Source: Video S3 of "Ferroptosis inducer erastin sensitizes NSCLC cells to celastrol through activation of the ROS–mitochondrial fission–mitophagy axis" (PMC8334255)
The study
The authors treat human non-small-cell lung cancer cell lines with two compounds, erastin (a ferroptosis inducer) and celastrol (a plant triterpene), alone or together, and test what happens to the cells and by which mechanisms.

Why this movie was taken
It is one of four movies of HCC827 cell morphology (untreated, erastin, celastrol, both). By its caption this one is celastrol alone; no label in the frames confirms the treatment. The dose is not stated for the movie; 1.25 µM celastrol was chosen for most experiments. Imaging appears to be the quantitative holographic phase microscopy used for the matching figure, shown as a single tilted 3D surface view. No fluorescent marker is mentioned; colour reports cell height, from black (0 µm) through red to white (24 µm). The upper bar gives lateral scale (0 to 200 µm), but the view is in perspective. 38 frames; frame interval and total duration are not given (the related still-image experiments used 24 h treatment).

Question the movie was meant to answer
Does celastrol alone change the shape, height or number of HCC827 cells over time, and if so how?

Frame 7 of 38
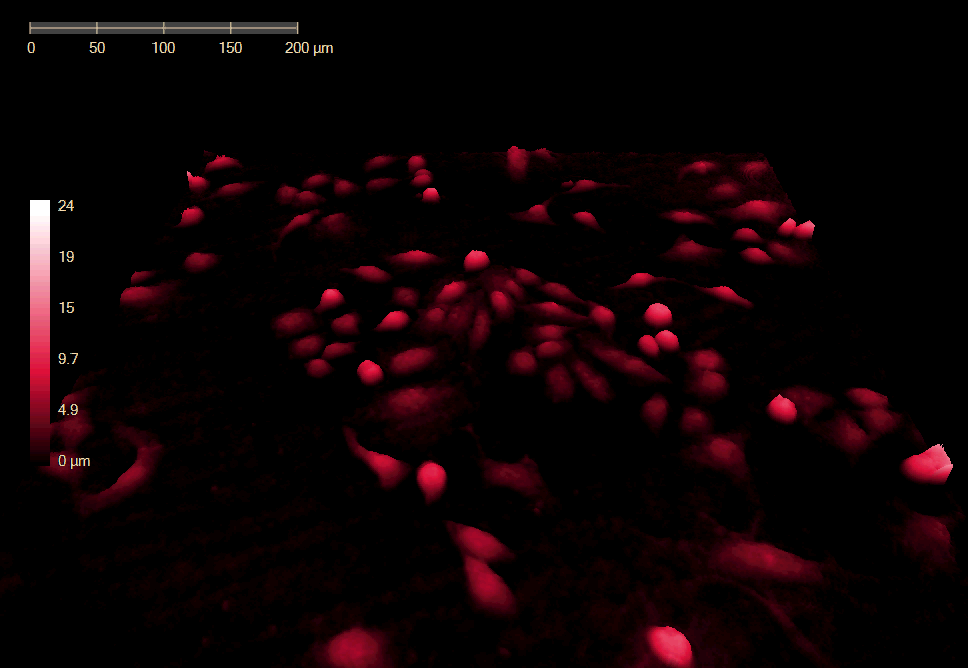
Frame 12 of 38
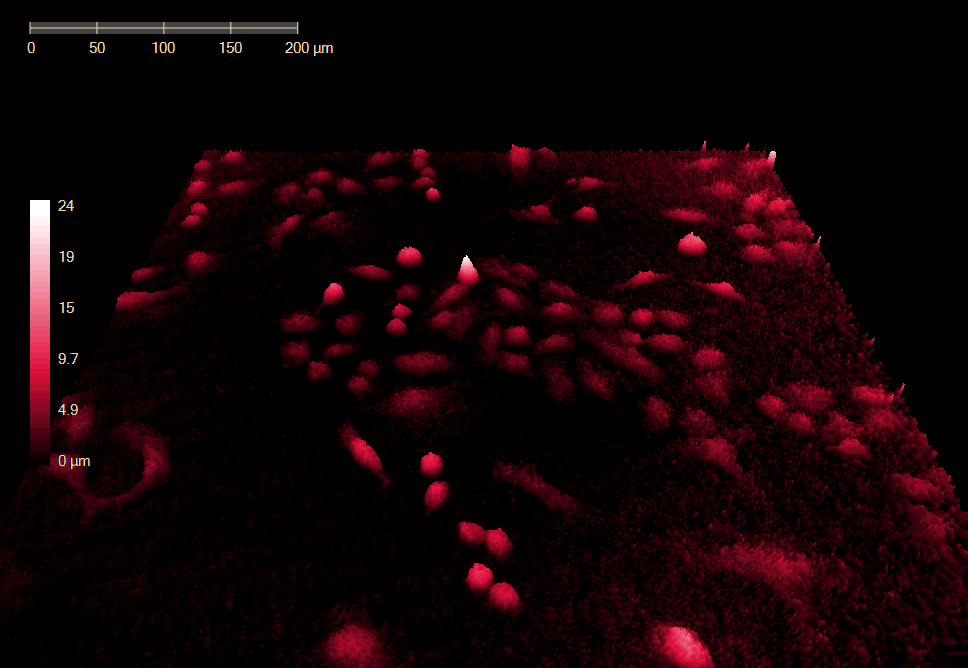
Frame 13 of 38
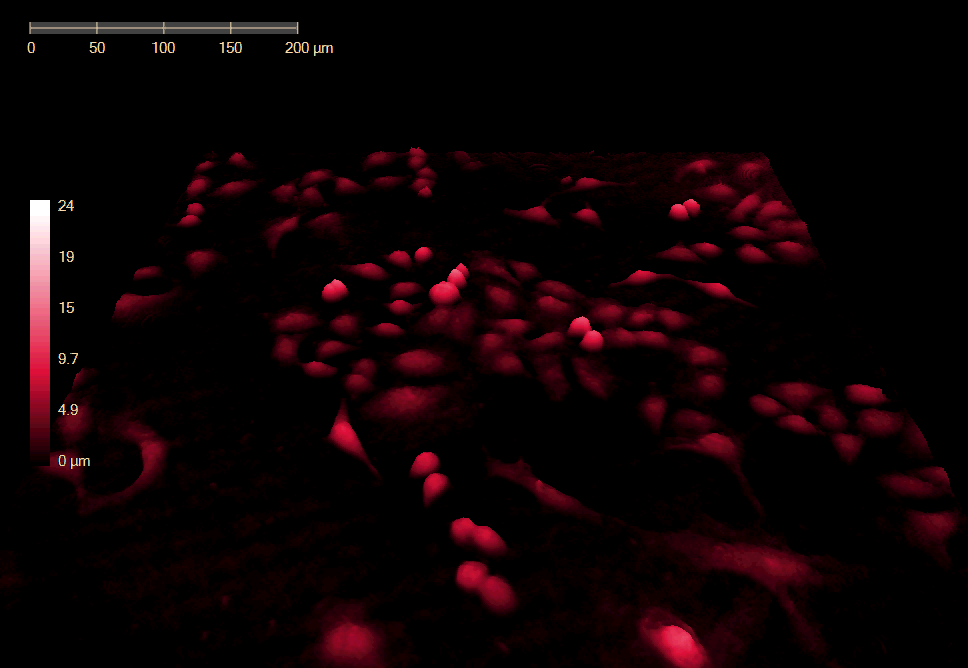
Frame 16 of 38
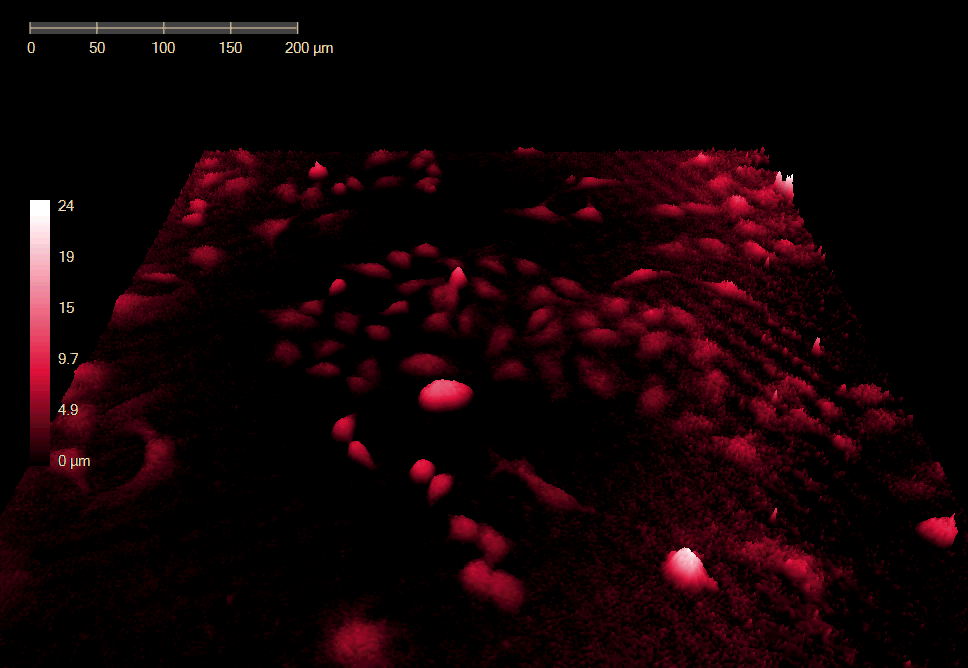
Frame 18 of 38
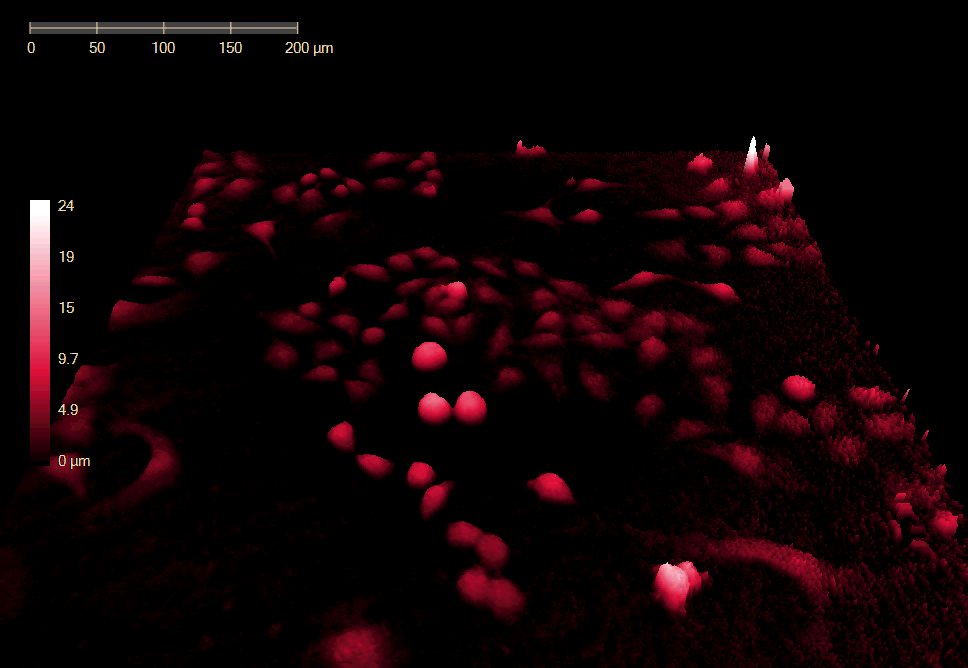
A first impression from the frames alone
Three failing or rounding cells appear mechanically linked before they converge. Frames show a long thin process from the cell beyond the island reaching toward the large elongated cell (about frames 9-14), and a tail still pointing to it as that cell retracts into a sphere (20-23). The large cell's curved end also meets the tall dying cell (20-23). When the large cell shortens into a rod and then a sphere (24-25), all three end up touching, and the tailed cell breaks up in frame 26. Retracting cells are known to pull on attached fibres. It is a guess that these processes transmit force or damage, so that one cell's rounding drags its neighbours and helps detach or kill them. Local stress acting on three nearby cells is an alternative.

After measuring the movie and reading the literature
Rounding giant cell drags two stuck neighbours
In a single event, a very large lung cancer cell in a celastrol-treated field drew itself into a ball and two smaller cells touching it moved along with it, but both had rounded or were breaking up beforehand, and the large cell spread out again.

First, the limits: this is one event. The decisive tests, cutting the link and imaging raw phase at short intervals with membrane and DNA labels, cannot be run on these files. Around six rounding cells inspected by eye in the untreated and erastin movies showed no visible hauling, although several touched a neighbour. Nothing ties the event to celastrol.

In the foreground one very large spread cell has two smaller neighbours: a cell sending a thin tail toward it, and a tall cell at its left. The tail is real. It stands above background in frame 10 and strongly in 22-23, but is marginal in 9 and 21 and cannot be followed through noisy frames 15-20. Whether it is a continuous membrane process, a retraction fibre or a simple contact cannot be told.

The best evidence for linkage is where and when the neighbours move. I rectified the tilted view to approximate ground coordinates. Between 23 and 24 the large cell draws in its left end. The tall cell's remains at that end travel about 47 um along a similar path, while the tailed sphere, joined nearer the middle, moves about 8 um. Between 24 and 25 the large cell collapses into a ball, and 2 of 2 neighbours travel about 40 um in similar directions. Island patches shift by medians of 0.4 and 2.2 um. Passive dragging is the simplest account; force is inferred.

Several results weaken the first reading. The tall cell had already jumped about 50-60 um in 13-14, while the large cell stayed extended, and was fragmenting long before the collapse. The tailed cell rounded by frame 20 and moved about 26 um in 22-23, before the main shortening; this partly meets the reader's own refutation criterion. A third cell, faintly linked earlier, was not dragged. The large cell is not failing: it stays round for six frames, shows two lobes once, then spreads with debris attached. That fits mitotic rounding, but there is no DNA marker. The tailed cell broke up one frame after being hauled, yet cause is not shown for either death.

In the co-treated movie a bridged pair kept its distance through frame 22 and was closer only in 34-37, when no bridge was visible; I do not count it.

The passages of the source paper I read do not mention the event and state that single treatments did not alter morphology. Rounding cells holding fibres, exerting force on neighbours and strengthening cell-cell adhesion are in print. What is left is a modest single instance: rounded or dying neighbours carried tens of microns.

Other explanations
1. Neighbours shorten their own attachments and pull themselves in (about 15% for the whole; about 60% for the 22-23 step; plausible for the 13-14 jump). For: the tail shortens in 20-23, and both early moves precede the collapse. Against: debris already fragmenting is unlikely to migrate 47 and 40 um along the large cell's path.
2. Separate stresses acting on three nearby cells (about 10% for the motion; the most likely account of the two deaths). For: rounding and fragmentation precede the collapse; the left cell's daughters also broke up around 27-28. Against: does not predict moves matched to contact site.
3. Loose cells carried by flow, bump or stage shift (about 7%). For: weak anchorage; the 13-14 jump. Against: island stays put; direction follows the large cell.
4. Rendering or splice artefact (about 3%). No duplicate or splice. Height parallax was not measured; it acts mainly along depth, so it should not create the sideways parts of the moves (39, 30 and 27 um).
Separate question: large cell dying, as first read (about 10%). Against: it re-spreads in 31-38.

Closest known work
Nearest, opened by passages: PMC7423972, a review: rounding cells keep retraction fibres, generate force, and in MDCK monolayers exert force on neighbours and substrate. Same: a rounding cell acts on neighbours. Differs, and left as new: dying or rounded neighbours in sparse culture carried tens of um, once.
PMC10104879 (opened by passages): mitotic HeLa cells lower matrix adhesion and strengthen cell-cell adhesion. Same: a reason attached neighbours could come along. Differs: force spectroscopy, no dragging.
PMC12528690 (opened by passages): apoptotic cells retract and leave substrate-bound remnants. Same: retraction of dying cells. Differs: no dragging of neighbours.
PMC8460252 (abstract only): progenitors pulled by an adjacent layer through retained contacts. Same: dragging by attachment. Differs: zebrafish development, living cells.
PMC9957731, PMC11269155 (abstracts only): giant cancer cells and failed cytokinesis; relevant only to the large cell's fate.

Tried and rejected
Splices and repeats: none found. Drift by block matching: first attempt failed on a library argument, rerun in a check. Link test uninformative in 13-14. Single-threshold segmentation merged the three cells from 24 on; watershed was used for 20-25. Frame interval and true height could not be recovered; scale rests on assumed view angle and field. Left spindle cell: rounded and divided in 18-21, daughters not visibly dragged in 24-25 and broke up around 27-28. The first filing gave the S4 pair as about 44 um apart at frame 28; the partner was not detected in frames 25-31, so that number is withdrawn and replaced by the values listed in a check. 'Much less' for height parallax was also unmeasured and is withdrawn. Not tested: measured displacements around rounding cells in other movies.

